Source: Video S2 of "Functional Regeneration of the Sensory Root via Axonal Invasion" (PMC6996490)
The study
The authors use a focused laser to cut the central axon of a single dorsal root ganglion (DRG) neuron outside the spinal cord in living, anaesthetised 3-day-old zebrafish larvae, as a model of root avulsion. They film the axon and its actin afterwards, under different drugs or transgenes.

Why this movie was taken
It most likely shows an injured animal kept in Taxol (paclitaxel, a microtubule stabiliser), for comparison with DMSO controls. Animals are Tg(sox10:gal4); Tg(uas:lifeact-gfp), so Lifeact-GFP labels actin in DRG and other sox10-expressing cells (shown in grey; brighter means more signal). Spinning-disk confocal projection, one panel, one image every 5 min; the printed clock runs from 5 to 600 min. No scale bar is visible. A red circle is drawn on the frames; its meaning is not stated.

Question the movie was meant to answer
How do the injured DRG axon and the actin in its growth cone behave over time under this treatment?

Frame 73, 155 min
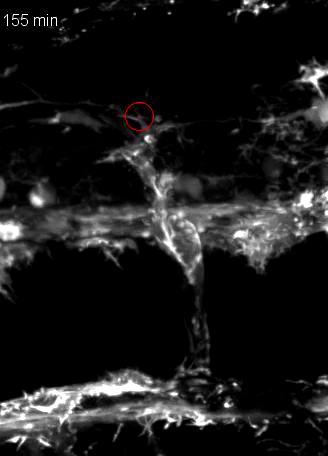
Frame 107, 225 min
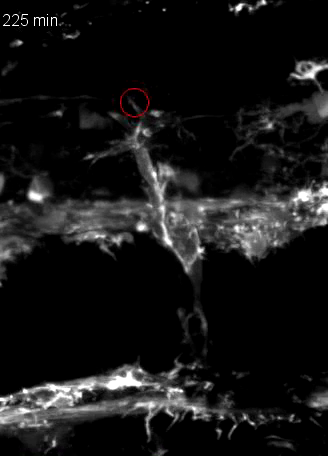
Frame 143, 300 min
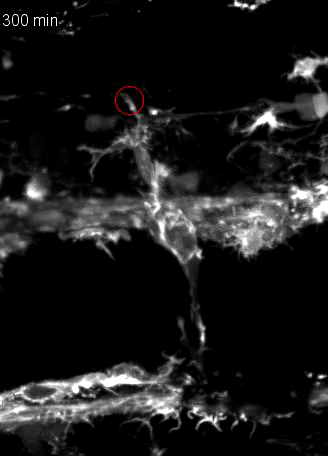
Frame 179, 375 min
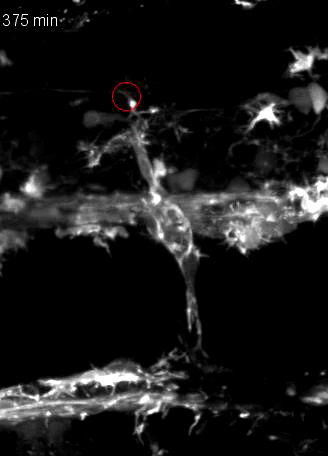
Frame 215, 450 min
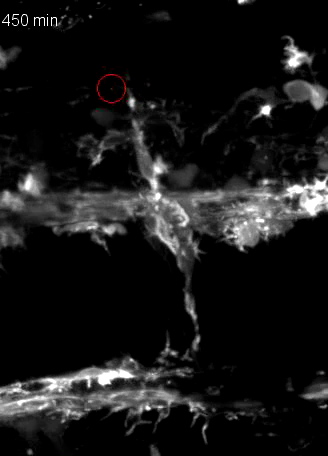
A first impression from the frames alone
The second focus may be another entry or branch point, linked to a fibre leading toward the actin hub. Seen: this focus is bright before the circled one and hardly moves. A thin, nearly straight fibre runs along the cord from its level toward the oligodendrocyte-lineage cell, clearest at about 275-325 min and again, thicker, at 395-410 min. Known: central DRG axons normally divide into branches running in both directions along the cord. Inference: the two foci could be two attempts or two branches of one neuron pointing opposite ways, only one of which produces a lasting fibre. A glial contact point is also possible. The notes left this focus without an owner.

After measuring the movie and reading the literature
Second actin spot and fibre toward a glial cell
In one injured fish, a second stationary actin spot beside the circled axon tip lit up earlier and stayed bright for hours, and a thin fibre intermittently joined this area to a nearby glial-looking cell, but the film cannot show whether spot and fibre belong to a second axon branch, to glia or to both.

What cannot be tested comes first. Whether the second focus and the fibre belong to the injured neuron needs a single-cell label, a glial label and depth; this one-channel projection has none. Everything below comes from one root in one animal, whose Taxol treatment is probable and not certain.

The first reader's observation holds. After registration the second focus stays within about 5 px of one place from 105 to 450 min, is bright without a break from 230 to 380 min, and leads the circled spot by 60-90 min at four thresholds. The fibre is real too: its band is empty until 95 min, 63% covered at 305-345 min and 78% at 395-425 min, while a blank band above stays at zero.

Its history is mixed. Faint threads leave a branched fan on the root side by 105-125 min, and coverage later fills from both ends. In the thick phase a hub-side patch and a mid-fibre patch both shift toward the root between 380 and 420 min, and a gap opens at the hub. So the thickening does not look like outgrowth from the focus. But the mid-fibre patch arises in place, so delivery from the glial cell is not shown either.

I prefer, at about 40%, a second actin concentrate on a root-side process beside a bridge made partly by a glial process. Progenitor processes reaching this entry zone are described in the same transgene (PMC9207214). Two opposite branches of one neuron remain close at about 32%. Several measurements favour them: root-side threads came first, weak signal joins the focus to the circled pillar at 435-550 min, and the two foci fluctuate together slightly more than chance (0.39 against a null up to 0.30), although an unrelated band gives 0.37. The paper also states that regenerated axons form anterior and posterior projections and shows paired projections in Figs 1I-J, S1G and S4A.

The other movies help little: 0 of 3 show paired stationary foci with the same detector, at different scales and treatments. In 1 of 3, Video S4, the circled tip meets a glial-like hub.

Figures 1-4, S1, S2 and S4 describe concentrates that follow one another and branches after re-entry, but I found no simultaneous foci, fibre or glial contact described. Each part has a precedent, so this is a new case of a known kind and of modest interest.

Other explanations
1) Two entry points or opposite branches of one neuron (first reader), about 32%. For: root-side threads appear first; the circled axon later runs left while this fibre runs right; signal of 21-69 grey levels joins focus and pillar at 435-550 min, with the circle clear of the path, against background near 0; detrended brightness of the two foci correlates 0.39, outside a circular-shift range of -0.34 to 0.30, and 0.33 after removing a reference band; paired diverging projections are drawn in Figs 1I-J, S1G and S4A. Against: the fibre base is the fan, not clearly the focus; the thick phase shifts toward the root; the correlation with the unrelated reference band is 0.37, so shared imaging changes explain part of it. 2) Root-side branch that touched the hub, broke and withdrew with a bright end, about 15%. For: the segment stays continuous with the root side at 405-420 min and a mid-fibre patch arises in place. Against: a separate patch also shifts on the hub side at 380-400 min. 3) Root glia process, crossing in projection, or remnant of the cut axon, about 13%. For: sox10 labels glia; another stationary spot lies near x149, y148. Against a remnant: the old fibre lies about 20 px more dorsal and fades as the focus brightens.

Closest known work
Nearest: PMC9207214 (opened by keyword): same transgene; oligodendrocyte progenitors extend processes that contact the DREZ after pioneer axon entry, also studied with paclitaxel. Same: glial process to the entry zone. Left as new here, in 1 animal: a second stationary focus on an injured root, and a fibre that parts from the hub end. PMC6362287 (opened by keyword): actin concentrates at the DREZ, early and robust with paclitaxel, followed by bifurcation. Differs: development, one growth cone. PMC6996490 (source, opened): serial concentrates and paired projections after injury. PMC4181976 (abstract only, a check, not opened): progenitor processes retract on contact with motor root glia.

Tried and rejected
Drift, duplicate frames and global brightening as causes of the focus: rejected. My earlier claim that the two foci share no fluctuation was too strong: 0.39 lies just outside the shift null. My earlier single bright stretch moving at about 1 px/min was read from a kymograph; peak finding gives two patches, so that speed is withdrawn. Any focus-to-pillar gap before about 435 min is unusable because the circle overlay blanks pixels there. The automatic tip tracker jumped and was not used. Hub and parts of the foci saturate. No z data.

